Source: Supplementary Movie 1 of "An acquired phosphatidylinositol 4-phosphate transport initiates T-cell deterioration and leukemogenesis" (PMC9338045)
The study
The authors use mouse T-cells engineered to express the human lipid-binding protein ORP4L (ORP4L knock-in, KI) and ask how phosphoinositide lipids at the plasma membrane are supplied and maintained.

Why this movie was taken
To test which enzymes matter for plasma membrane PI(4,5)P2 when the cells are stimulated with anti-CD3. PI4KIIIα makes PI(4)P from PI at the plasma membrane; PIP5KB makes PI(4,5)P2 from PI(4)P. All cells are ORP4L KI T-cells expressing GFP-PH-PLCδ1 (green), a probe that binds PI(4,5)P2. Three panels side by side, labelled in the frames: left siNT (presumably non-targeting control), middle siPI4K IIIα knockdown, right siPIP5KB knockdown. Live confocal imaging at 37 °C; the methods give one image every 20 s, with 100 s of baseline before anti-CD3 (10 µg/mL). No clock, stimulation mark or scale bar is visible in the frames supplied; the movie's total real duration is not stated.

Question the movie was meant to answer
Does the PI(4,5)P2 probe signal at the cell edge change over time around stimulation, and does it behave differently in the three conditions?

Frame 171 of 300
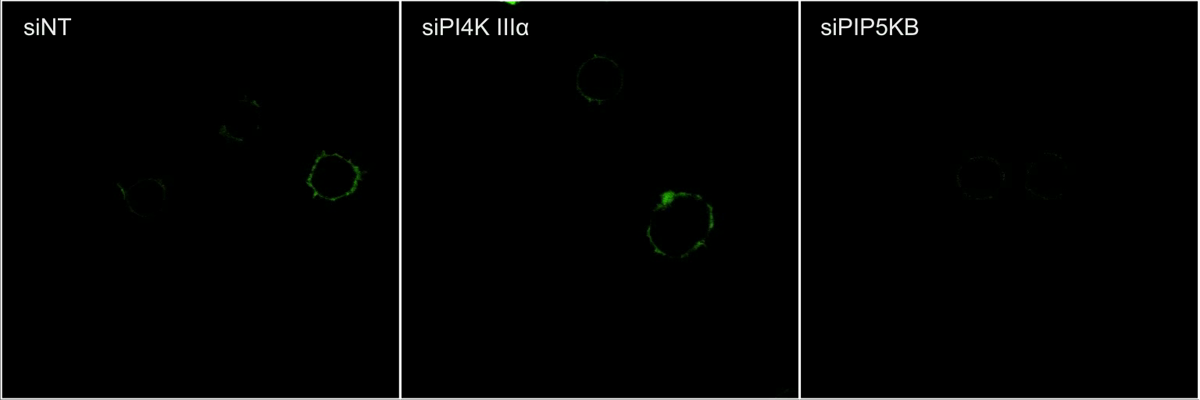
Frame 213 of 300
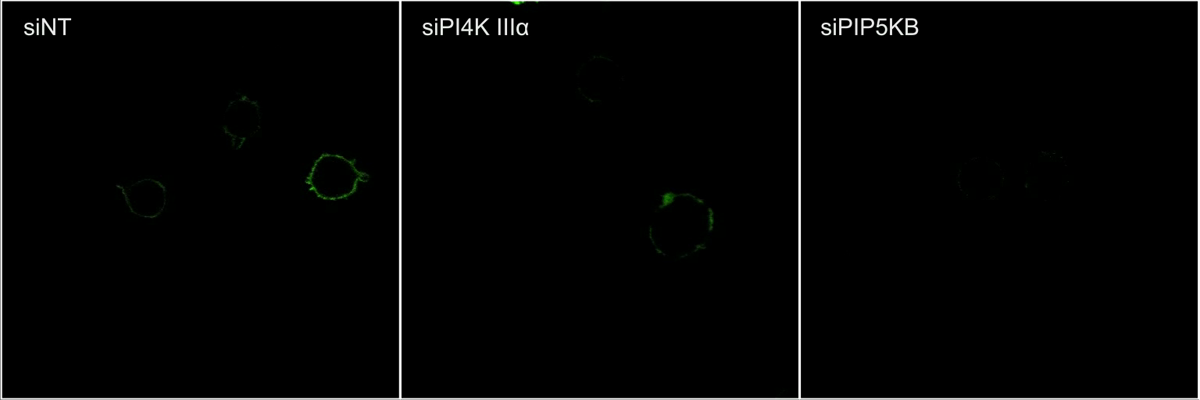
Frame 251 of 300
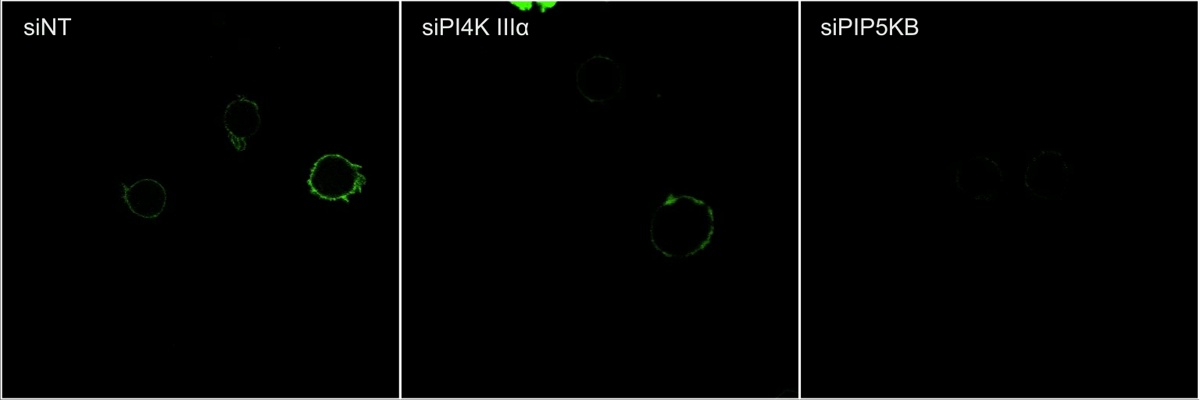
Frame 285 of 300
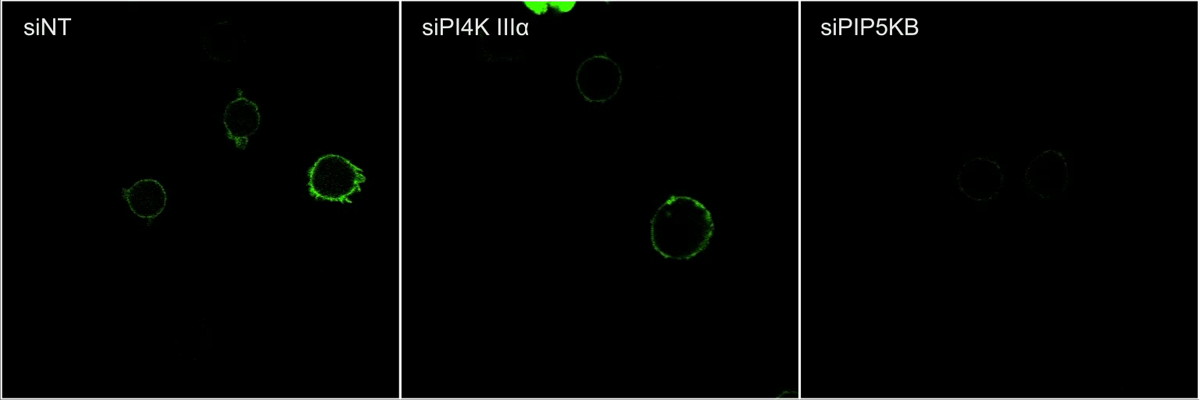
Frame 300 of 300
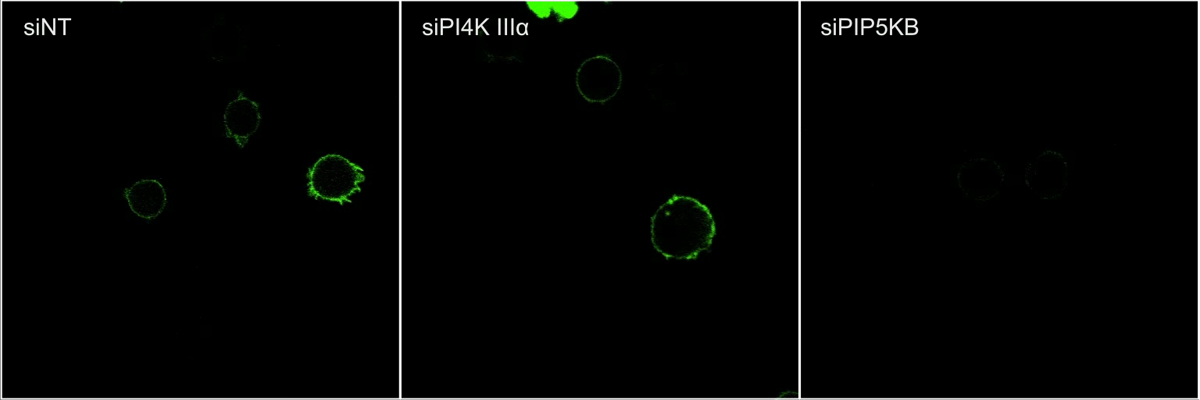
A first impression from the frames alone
Cap shrinks while the rim of the same cell regains PI(4,5)P2 probe. Seen: the thick cap goes from a knot to a narrow wedge to small patches, while the rim beside and opposite it fills in and brightens. A change in detector gain or uniform bleaching would move both parts the same way. Inference: a folded, probe-rich membrane store, possibly a uropod-like pole, unfolds or disperses into the surface. Part of the apparent siPI4KIIIα recovery could then be redistribution of existing lipid or membrane rather than new synthesis. A change of focal plane that leaves the cap while cutting the rest better is the main alternative. One cell only.

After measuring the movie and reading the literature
Bright cap fades as cell edge re-brightens
In one T-cell (1 of 2 in its knockdown panel) a bright bulge at the edge shrank while the rest of the edge regained its lipid-probe signal, but in the imaged plane the bulge faded too early and lost too little to have supplied that recovery.

The decisive experiments, a z-stack, a membrane or uropod marker and photoactivation of the bulge, cannot be done from this movie. The finding rests on 1 of 2 siPI4KIIIα cells and on no other movie, because none of the other four carries this probe.

That cell begins with a thick, partly saturated bulge. The first reader saw it shrink as the rest of the edge regained PI(4,5)P2 probe, and proposed that stored membrane or lipid spread outward. Both halves are visible: between frames 212 and 284 the bulge's half-maximum area falls from 94 to 50 px while the remaining rim rises from 14,269 to 47,627 counts, unsaturated.

Timing and amount do not fit transfer. The bulge had contracted since about frame 85-100, while everything dimmed. Its last rapid loss, frames 212-222, came with the rim flat at its minimum; afterwards total signal in the bulge sector rose. Rim gain exceeds loss of bulge excess 4- to 60-fold depending on window and sector, and undoing a display gamma mostly increases the mismatch or removes the loss. All 20 non-cap sectors recover, with no ordering by distance from the bulge (rho -0.08, p 0.73); the same test detects a synthetic front (0.995). Rapid lipid diffusion would leave no front, so the amounts carry more weight.

Some measurements cut the other way. The bulged cell regained 56% of its loss, its neighbour 42%, so a small contribution is possible. That neighbour has a milder bright arc of its own. In siNT-top a bright knob regrows fully, so loss of a protrusion is not general.

The best account is general edge recovery, seen in 5 of 5 siNT and siPI4KIIIα cells, plus separate retraction, or departure from the optical slice, of one protrusion. Tilt or focus may cause the 212-222 step: the fitted centre moves about a pixel, and late haze and an internal spot appear. Rim width and radius do not change across it, which argues against gross defocus but not local tilt.

The paper averages 30 points per cell and illustrates a cell without a cap; I found no discussion of this structure. Uropod retraction on T-cell activation, linked to PIP5K, is published (PMC3214035), and bright PH-PLCδ1 patches can be topology alone (PMC6679585). What is left is one unmarked example. It neither undermines nor proves the paper's reading of recovery as resupply.

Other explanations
1. Cap as the main source of the rim's recovery (first reader): about 5%. FOR: excess falls overall while rim rises; capped cell regains 56% against 42% (n = 1 each). AGAINST: order, amount, no distance ordering. It meets the reader's own refutation test ('rim gain far exceeding cap loss'), in plane only. A minor contribution, or cap membrane lying out of plane, is not excluded.

2. Focus change or tilt as main cause of the 212-222 step: about 25%. FOR: excess drops 37% over four to five distinct images while the fitted centre moves about 1 px (223.9 to 225.0); radius drifts 31.2 to 30.0 px by 284; late haze and an internal spot. AGAINST: across the step rim width stays 3.0 px (3.0-3.25 throughout) and radius 31.0-31.5; shrinkage began long before. A tilt affecting only the cap would pass these tests. Unresolved.

3. PI(4,5)P2 microdomain dispersing: about 5%. No inert marker; folds look the same (PMC6679585).

4. Display contrast, gamma or saturation: cannot make rim and cap diverge within one unsaturated frame set, but flattens early cap values, and undoing gamma shrinks or removes the net cap loss, weakening the observation itself. About 5% as main cause.

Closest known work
Nearest: PMC3214035 (opened, passages). T cells retract the uropod on APC contact (9% still had one at 2 min), delayed by PIP5K β/γ90 overexpression; PLCδ-PH can accumulate transiently at the distal pole. Same: probe-rich pole lost on T-cell activation, if our cap is such a pole. Differs: APC contact rather than anti-CD3 in solution; no PI4KIIIα knockdown. Left as new: only that in one cell the pole was not refilled to the degree that the rim was.

PMC6679585 (opened, passages): PH-PLCδ1 patches in C. elegans zygotes are filopodia; topology accounts for the signal. Same: bright patches; differs: organism, no stimulation.

PMC3757496 (opened, passages): PIPKIγ90 caps with flotillins in the T-cell uropod. Same: PIP2-making enzyme at a pole; differs: chemokine, cap formation.

PMC7073024 (opened, passages): review; ERM dephosphorylation, microvillus breakdown. Background.

PMC9810531 (opened, passages): Nir3 supports PIP2 replenishment after anti-CD3. Differs: no cap.

PMC6162341 (abstract only): PI(4,5)P2 falls at the CTL synapse. Differs: synapse region.

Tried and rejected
Mass balance with two cap sectors and gamma 1, 1.8, 2.2: cap cannot supply the rim in plane. Spreading front: not found, while a synthetic front is found. In-plane rotation: about 2° per interval outside the cap, rejected. Rim defocus: width unchanged. Uniform gain/bleaching: rejected for the divergence. 'Features always vanish on recovery': rejected; siNT-top's knob regrows (excess 32 to 462) and siNT-bright grows new ones. Rim unevenness (CV) falls on recovery in several cells, but not in siNT-bright, and dim frames inflate it, so it is not used as proof. My earlier wording that the small cell recovers 'proportionally more' held only as fold over minimum (8.9 against 3.3); as fraction of loss regained it is less, 42% against 56%, so it is withdrawn. Automatic circle fits failed on dim cells and were replaced. First crops cut off the cap.

